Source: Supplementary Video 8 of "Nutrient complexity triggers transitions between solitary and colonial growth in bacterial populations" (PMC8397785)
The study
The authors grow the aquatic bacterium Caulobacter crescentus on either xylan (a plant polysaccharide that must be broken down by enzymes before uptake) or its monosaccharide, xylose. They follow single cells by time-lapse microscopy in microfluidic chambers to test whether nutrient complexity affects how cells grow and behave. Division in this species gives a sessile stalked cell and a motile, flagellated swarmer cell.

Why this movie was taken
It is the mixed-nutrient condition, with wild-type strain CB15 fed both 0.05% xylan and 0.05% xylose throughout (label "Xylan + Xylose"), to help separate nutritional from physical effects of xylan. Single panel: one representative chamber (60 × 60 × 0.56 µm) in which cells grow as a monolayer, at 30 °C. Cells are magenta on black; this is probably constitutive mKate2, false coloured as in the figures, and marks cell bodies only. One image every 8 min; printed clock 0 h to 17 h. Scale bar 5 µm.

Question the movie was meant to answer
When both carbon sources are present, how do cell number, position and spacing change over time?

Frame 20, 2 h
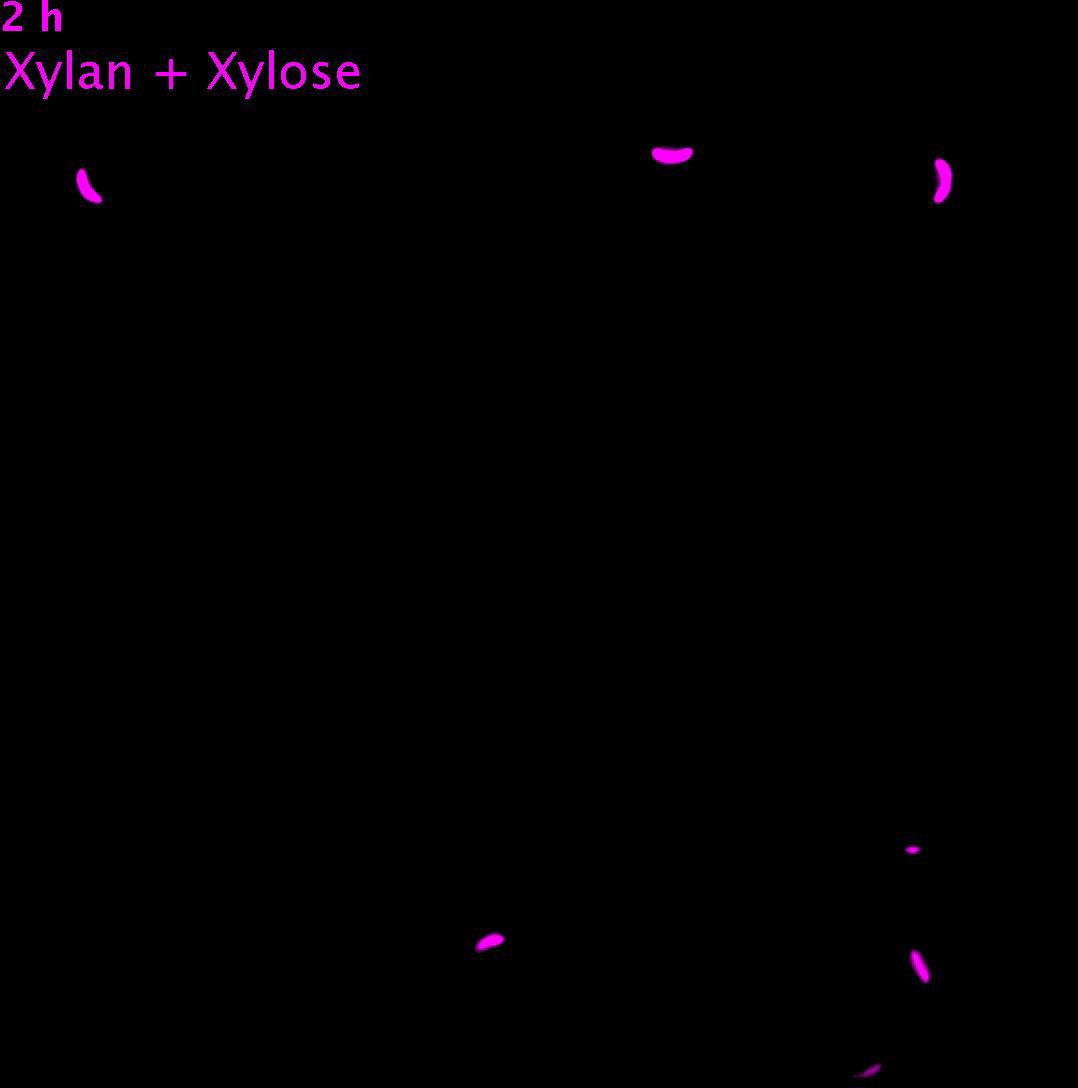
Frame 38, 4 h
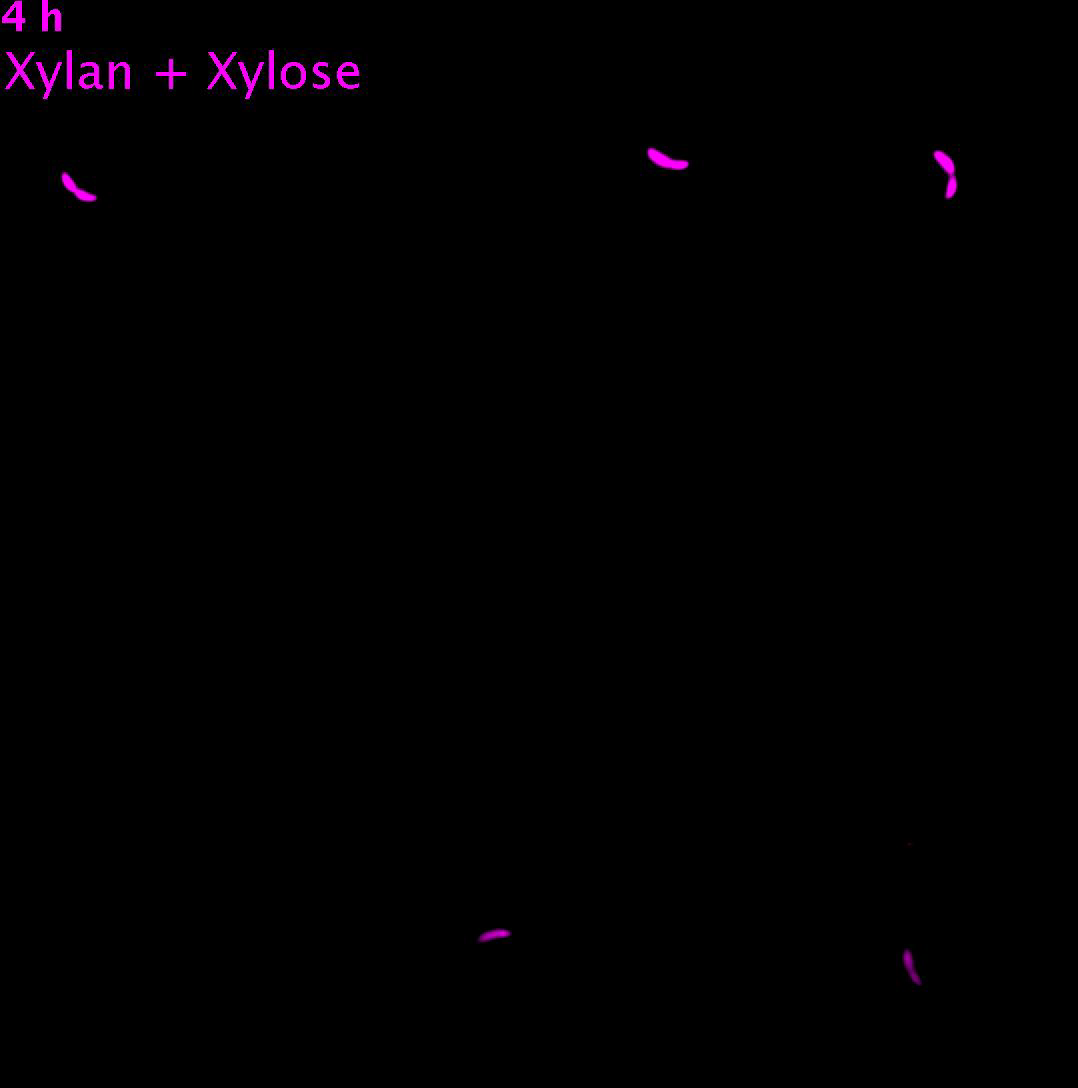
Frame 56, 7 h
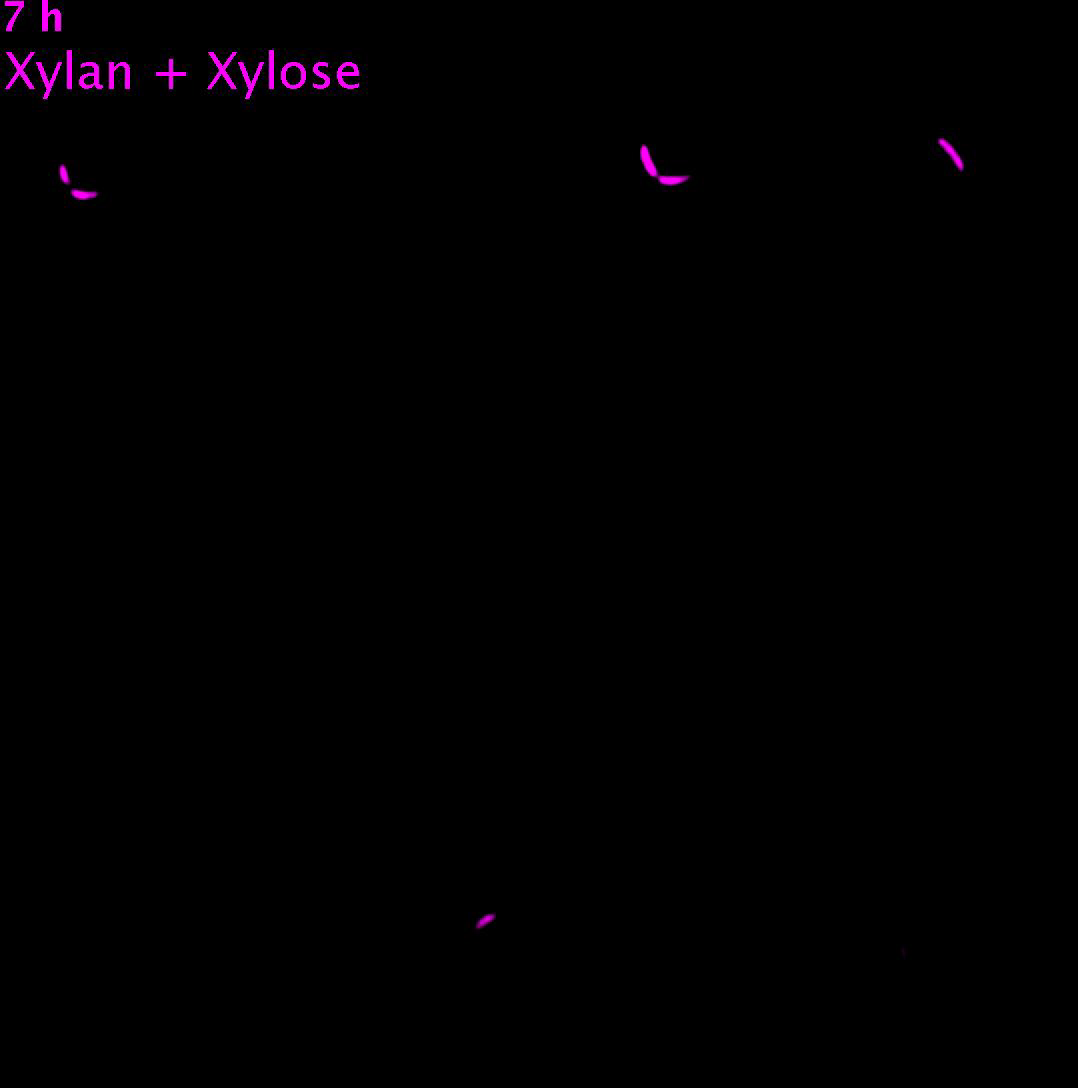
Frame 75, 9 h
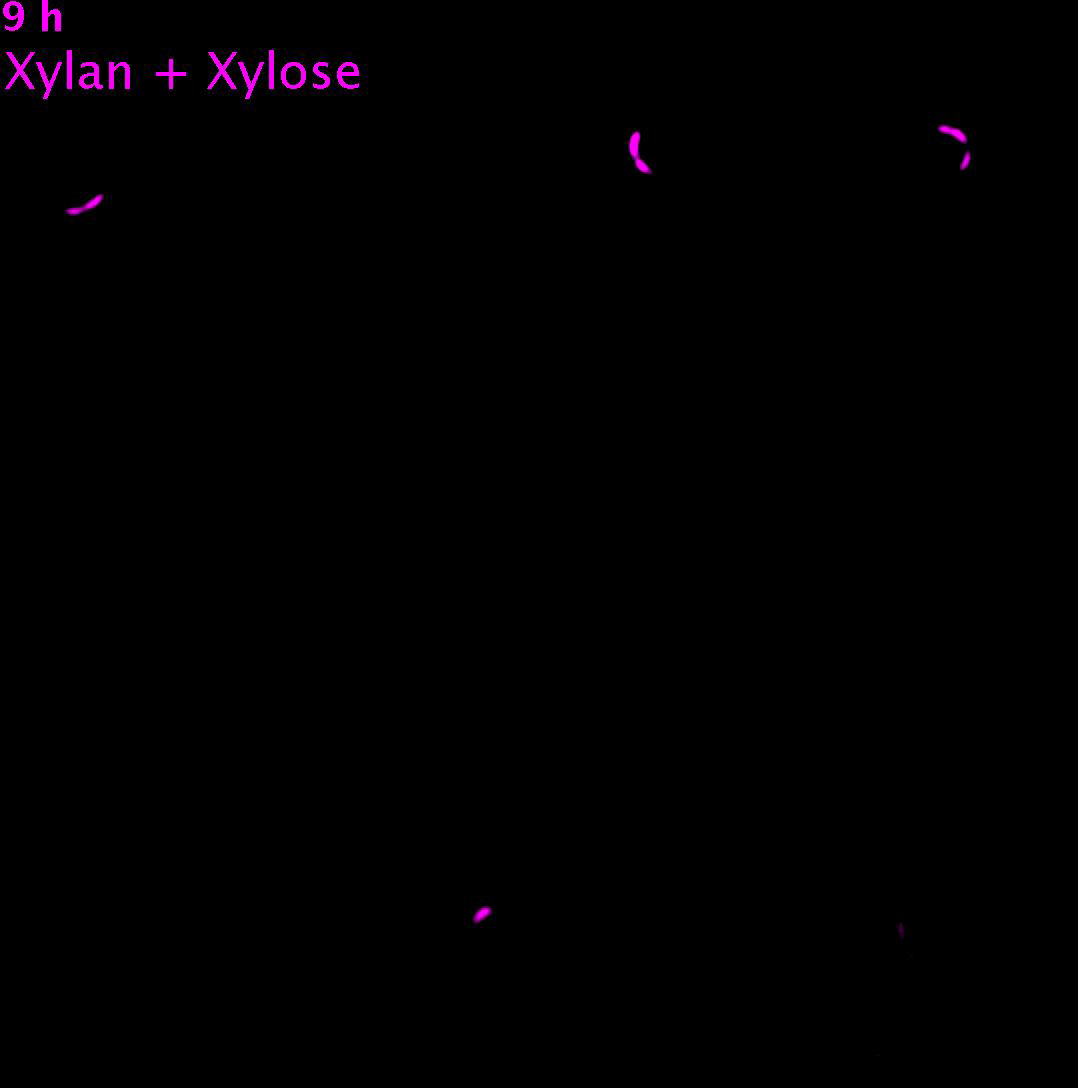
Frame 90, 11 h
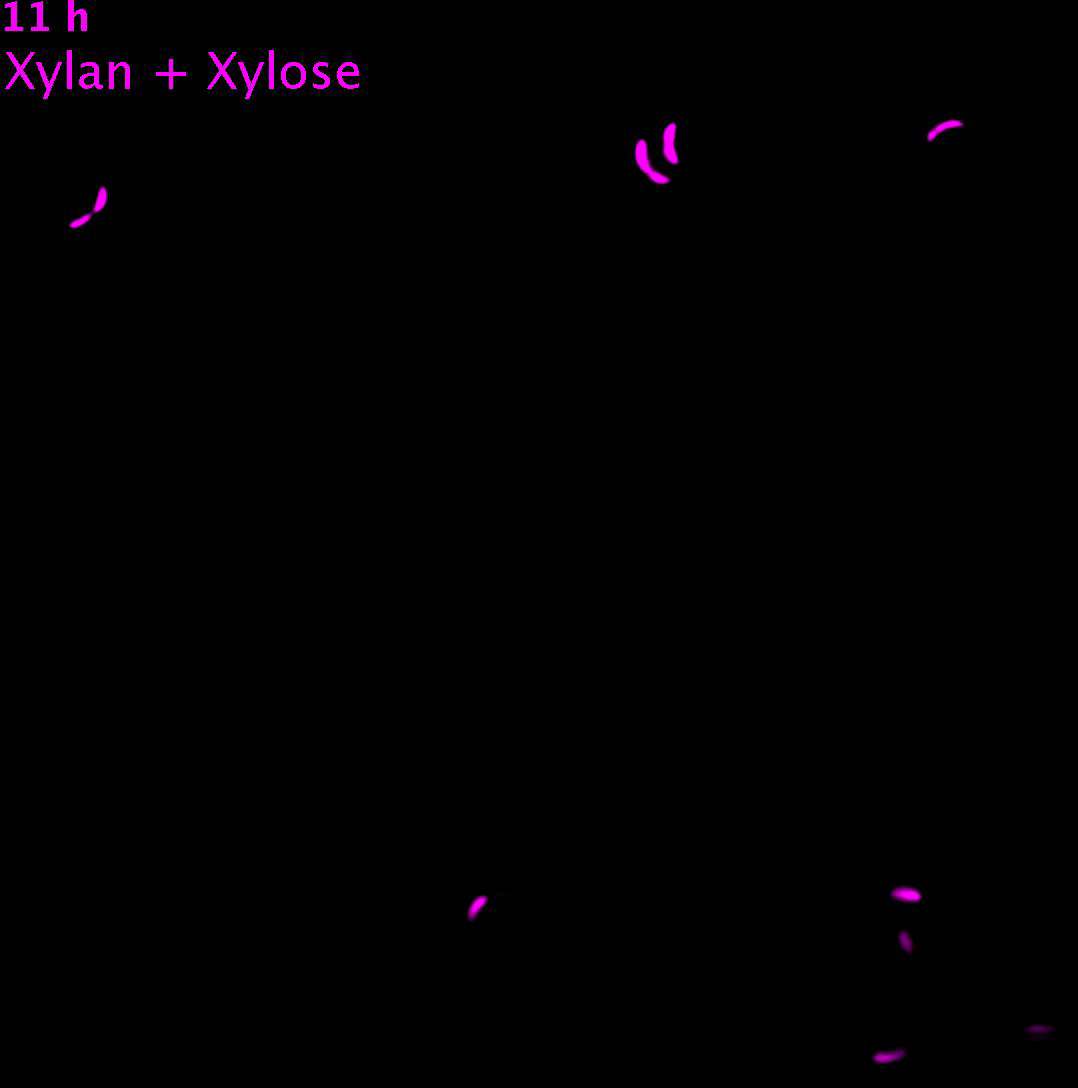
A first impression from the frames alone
Resident crescents turn slowly over many divisions, in a direction that seems set by their own curvature. Seen: the outer (convex) side of each resident changes direction gradually across successive births. In the upper-right cell it faces right near frame 20, up near frame 83 and left near frame 102, about half a turn counter-clockwise. In the upper-left cell it goes from left (frame 20) through down (frame 63) toward the right (after about frame 118), also counter-clockwise. The lower-middle cell turns less, in the same sense, by about frame 79. The upper-middle cell turns the opposite way, from down (frame 20) to left (frames 63-75). The end that stays is the left or upper-left end in the upper-middle, upper-right and lower-middle cells, and the right end in the upper-left cell. Traced from the staying end to the free end, three cells bend clockwise and turn counter-clockwise, while the upper-middle cell bends and turns the other way. In all four, rotation opposes the bend. The notes record the fixed pole but not this turning. Inference: a flagellum at the free pole that pushes toward the body would give exactly this sign of torque on a curved cell pivoting at its holdfast. Alternatively, if the free pole keeps its direction while the cell grows and bends, the stalked half must counter-rotate, and each release locks in a step. A uniform flow would not obviously produce opposite senses in neighbours. Only four cells, one with a small turn, so this could still be chance.

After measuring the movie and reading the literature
Anchored curved bacteria sometimes slowly turn while dividing
In this movie four of four tracked curved Caulobacter cells that stay put while shedding daughters slowly turned against their own bend, by 27 to 161 degrees, but nine similar cells in two pure-xylose movies turned little or not at all, so this is not a general rule and its cause is untested.

What is missing comes first. No motility mutant, straight mutant or flow reversal exists in these movies, Supplementary Fig. 10 could not be opened, and the wider test is mixed: 0 of 9 pure-xylose lineages turned more than 17°.

A Caulobacter mother held by one pole grows a curved body, pinches off the free half as a swarmer, and repeats. The first reader saw four such mothers, fed xylan plus xylose, slowly change direction, each against its own bend. That is real. After their first divisions the upper-right cell turned 161°, the upper-left 104°, the upper-middle 72° and the lower-middle 27°, 4 of 4 against the bend (images). The upper-middle cell bends and turns the other way, so field rotation or a common alignment cannot explain it. It is not an even step per birth: the upper-right cell turned 9° through about four births and then 166° in 40 frames; the upper-left reversed for a while beside a neighbour; the upper-middle first turned about 20° with its bend.

The rule generalises weakly. In video 10, 2 of 2 tracked lineages turned against the bend (43°, 78°). In xylose videos 2 and 12, nine lineages lay between -13° and +17°; one kept within a 23° range through seven detected divisions. Outside the discovery movie 8 of 11 lineages have the predicted sign (binomial p=0.23; Wilcoxon p=0.042, resting on two lineages and windows partly chosen after viewing). Clear turning occurs only in the two movies containing xylan, a post hoc pattern confounded with chamber.

The cause is untested. A pushing flagellum has the right sign, and turning is fastest around separation in every movie measured. Video 7 shows pinched curved cells spinning in both senses, so torque is available. But published work on attached predivisional cells finds about two minutes of motion in alternating directions (PMC9568603), whereas roughly 60% of turning here accrues in the first three quarters of the cycle. A passive account, an arc lengthening while pivoting at one end, predicts 5-17° per cycle against an observed mean of 15°. It fails on the late upper-right burst, on the near-division timing in video 10, and on the still xylose cells unless their anchors are stiffer, which nobody measured. I put growth drag at 40%, separation or flagellar forces at 30%, chance slip at 20%, contact or flow at 10%.

The source passages and Fig. 2 that I read do not discuss this, and six searches found no match; Persat 2014 stayed unread. The deciding test is the same tracking in motility and crescentin mutants: growth drag predicts turning without a flagellum but not without curvature.

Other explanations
1. Flagellar torque, or hinge opening, close to separation (about 30%). FOR: a pushing flagellum gives the right sign (inference); rates are highest in the last quarter in all four movies measured; video 7 shows constricted curved cells spinning in both senses, 40-90° per 0.13 s frame if not aliased. AGAINST: PMC9568603 reports bending for about 2 min before separation, alternately toward and away from the curvature, with roughly equal push and pull; about 60% of turning here is earlier in the cycle; the xylose division step is nil (0.44 ± 1.68° in video 2, -0.65 ± 1.06° in video 12). Flagellated pole not identifiable.
2. Slow drift or holdfast slip, agreement with bend by chance (about 20%). FOR: outside this movie only 8/11 lineages have the predicted sign (binomial p=0.23) and only 53%, 50% and 67% of cycles are positive in videos 2, 12 and 10; main versus other movies differs only at p=0.056. AGAINST: slopes are against the bend in 13/15 lineages (Wilcoxon p=0.003, but including the discovery movie); the other 11 alone give p=0.042, resting on two lineages and windows partly chosen after viewing.
3. Flow or contact (about 10%). AGAINST: neighbours turn oppositely; headings do not converge. FOR: upper-left reverses when a neighbour merges; late upper-right turning coincides with daughters lingering alongside; a video 2 cell is displaced near frame 87.
4. Tracking or display artefact: excluded for the three large cases (images).
Post hoc pattern, not a test: the lineages that turn clearly are in the two movies containing xylan (slopes 2.7-16.1°/h in 6 lineages against -2.8 to 5.5°/h in 9 xylose lineages). Three chambers against one or two cannot separate medium from chamber.

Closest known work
PMC9568603 (nearest; passages opened): predivisional C. crescentus on beads or glass. Same: an attached curved mother is moved as a whole by the flagellum at its free pole before separation. Differs: minutes around one division and alternating directions; the passages read report no turning accumulated over generations. Left as new: slow turning over many divisions with a sense opposite to the bend in 4/4 lineages of one movie.
PMC6581867 (not opened; abstract): pilus retraction stands newly attached cells upright. Differs: initial attachment.
PMC6554397 (not opened; abstract): flow and motility in colonization patterns. Differs: population pattern.
Persat et al. 2014, cited in the supplement, could not be opened (id from memory); it is the most relevant unread paper on curvature.
Six searches returned no report of this turning.

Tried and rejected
- Parabola-fit base angle: biased by bend and constriction; replaced by a fixed-radius local angle.
- other4 lineage E: -166° from a tracking flip in frames 2-4; +11° from frame 8.
- other7 lineage C: -25° when started in a jump at frame 18; +3° from frame 26.
- other7 LL: cut at frame 86 because the cell is displaced afterwards; before its first division it turned about 40° WITH its bend.
- These window choices were made after viewing and favour the predicted sign; before them the Wilcoxon test was not run.
- Video 9 non-growing control: one cell only segmented (66-70° across frames 1-1351); other boxes failed.
- Video 7: spin sense cannot be tied to bend because poles are not identifiable.
- Not opened (limit of five): xylan-only videos 1 and 3, NA1000 videos 4 and 5, videos 11 and 13.

